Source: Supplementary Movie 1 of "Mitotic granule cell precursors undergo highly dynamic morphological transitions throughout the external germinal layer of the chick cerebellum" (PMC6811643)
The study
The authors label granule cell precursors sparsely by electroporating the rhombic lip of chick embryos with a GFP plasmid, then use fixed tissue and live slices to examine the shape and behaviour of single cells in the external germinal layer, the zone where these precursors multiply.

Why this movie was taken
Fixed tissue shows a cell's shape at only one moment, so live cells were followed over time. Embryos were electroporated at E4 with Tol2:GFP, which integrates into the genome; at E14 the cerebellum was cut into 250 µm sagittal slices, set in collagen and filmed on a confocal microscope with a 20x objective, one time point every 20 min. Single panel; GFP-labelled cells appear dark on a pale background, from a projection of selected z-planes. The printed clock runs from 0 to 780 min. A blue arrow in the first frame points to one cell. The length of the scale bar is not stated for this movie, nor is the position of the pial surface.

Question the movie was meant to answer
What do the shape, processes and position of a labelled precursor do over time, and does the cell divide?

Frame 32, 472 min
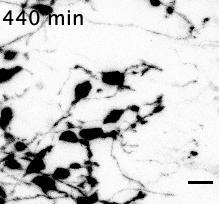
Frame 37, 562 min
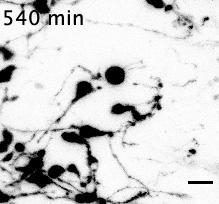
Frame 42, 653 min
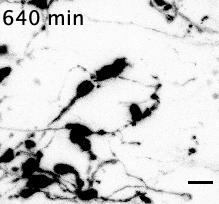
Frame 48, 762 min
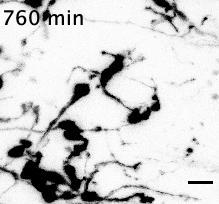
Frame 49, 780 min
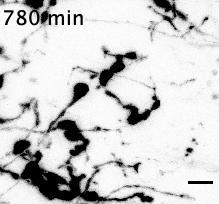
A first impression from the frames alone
Both daughters put out their first clear processes at the poles opposite the cleavage plane. Seen: the cell elongates at printed 600 min and is two-lobed at 620. By 680-700 the upper daughter has fine projections at its far end and the lower daughter has a hook at its opposite far end. No comparable process is visible at the waist. Established knowledge: in some cultured neurons the first neurite forms opposite the last division plane, near the centrosome. Inference: the division axis may set the first process site in cycling granule cell precursors, so polarity would be inherited from mitosis rather than restarted at random. The mother's last branches lay roughly along the same axis, so an old process site, retraction fibres or an outside cue could also explain the upper daughter.

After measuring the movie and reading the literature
Sister cells sprout processes facing away from each other
In two of three divisions that could be read, both daughters of a cerebellar precursor soon put out processes on the sides facing away from each other, but too loosely to show that the plane of division sets where they grow.

What speaks against the idea comes first. Of three divisions that could be read in the three movies, two showed prompt outward processes on both daughters, so 4 of 6 cells. In Movie 2 the pair stayed mostly smooth for about three hours, with a small stub on the cleft side and only a late outer tip on one cell. Of the four prompt processes, two were within 45 degrees of the pole when first clearly measured and all four were in the outer half. Because the sister blocks part of each cell, my rough estimate is that random sites would give four of four outer-half processes about three times in ten. A rule cannot be drawn from this.

The basic sighting is nevertheless real. After the arrowed cell divides, the upper daughter gains a tip and fringe on its far side from printed 640 min, and the lower one grows a thick hook at 680-720 min. The fibre that meets the waist was visible before cleavage and leads to a neighbouring bead chain, so it is not a new process.

The division axis is not fixed: the pair moves from 168 to 44 degrees in the main movie and from 165 to 52 in Movie 3 while processes emerge. In Movie 3 the first processes are 34-61 degrees off the pair axis. 'At the poles' is therefore partly a result of later turning, though why the pair turns is untested.

I also tested whether the turning brings the pair back to the mother's stretch axis. It does in Movie 3 (final difference 0-9 degrees), but not in the main movie, where the pair ends 30-52 degrees away, nor in Movie 2, where division starts 69-83 degrees away and later rough axes do not return. That is 1 of 3, so I drop it as a general account.

The simplest reading is that daughters sprout on their free sides as they move apart. The paper already says most dividing precursors do this and shows it in Fig 4H. Figs 2, 3 and 7 add nothing after division. Process sites carried through mitosis are already known in sensory neuron progenitors, as two reviews report, and respreading along retraction fibres is known in cultured cells.

Verdict: the observation is partly confirmed and is already in the source paper; the inference that polarity is inherited from the division axis is not supported. It would need many divisions in 3D, at minute resolution, with a centrosome marker.

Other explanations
1. Division axis or centrosome sets the site (the reader's idea). Against: only 2 of 4 first processes within 45 degrees of the pole; Movie 3's begin 34-61 degrees off axis; 0 of 2 prompt in Movie 2. For: 4 of 4 prompt processes lie on the outer half. About 0.12.
2. Chance plus blocking by the sister, the strictest form of the best explanation. My rough estimate (inference): if about 120 degrees is blocked, a random process falls in the outer half 3 times in 4, so four of four happens about 0.3 of the time. Not excluded.
3. The mother's stretch axis or old process sites are kept. Against: the pair returned to the mother's axis in 1 of 3 divisions only. Movie 3: mother 43-48, pair 165 then 44-52, final difference 0-9. Main: mother at 165-180 in f30-34, 8 in f35, 31 in f36; the pair starts 6 (whole-window mother axis) or 28 degrees (last three frames) from it and ends 52 or 30 away. Movie 2: mother 106-134, division at 23, so 69-83 away, and later rough pair axes do not return. Main mother had no visible lower-left process just before rounding. For: Movie 3 process angles within about 4-23 degrees of the mother's axis; faint strands on the main mother's old side at f37-38. About 0.1.
4. Local tissue cue or neighbouring fibres: bead chains run nearby in both movies. Not testable here; about 0.15.
5. Artefact: below 0.05 for the hook and upper tip; it does explain the left bead hits, and the waist fibre is an old neighbour.

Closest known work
- PMC6811643 (source, opened), nearest: same cells, same statement of opposite daughter processes. Left as new: only my angle counts, which do not support a rule.
- PMC8451944 and PMC10913830, reviews, opened: DRG progenitors lose polarity before division and daughters regrow processes from septin-marked former sites (Boubakar 2017, original not opened). Differs: peripheral lineage, molecular test.
- PMC10913830 also cites Pollarolo 2011 (fly sensory neurons) and De Anda 2005 (neurites near centrosomes); originals not opened.
- PMC7614879 (opened): cultured cells respread along retraction fibres into the mother's footprint; different cells.
- PMC3173449 (opened): model of a second process opposite the first; not about the division plane in the passages read.
- PMC4571082 (opened): plane of mouse granule progenitor division against the pia; process outgrowth not found in the passages read.
- PMC5290330 (abstract only): human neuroepithelial daughters regrow a process.

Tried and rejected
My own earlier idea that pairs turn back to the mother's axis: tested over a longer pre-mitotic window in all three readable divisions and dropped, 1 of 3. Waist process in the main movie: rejected, fibre predates cleavage. Left-side hits on the lower daughter: older bead. Movie 2 axes after frame 29 are rough (merged cells; frame 32 duplicates 31). Movie 3 protrusion angles after frame 49: the chain splits, not used. Movie 3 hits at frames 45-46 are a 3-6 px halo on smooth cells and set the noise level. A search for more round cells added no further division whose daughters I could follow. Not possible here: 3D angles, centrosome or membrane markers, minute sampling, a larger sample.

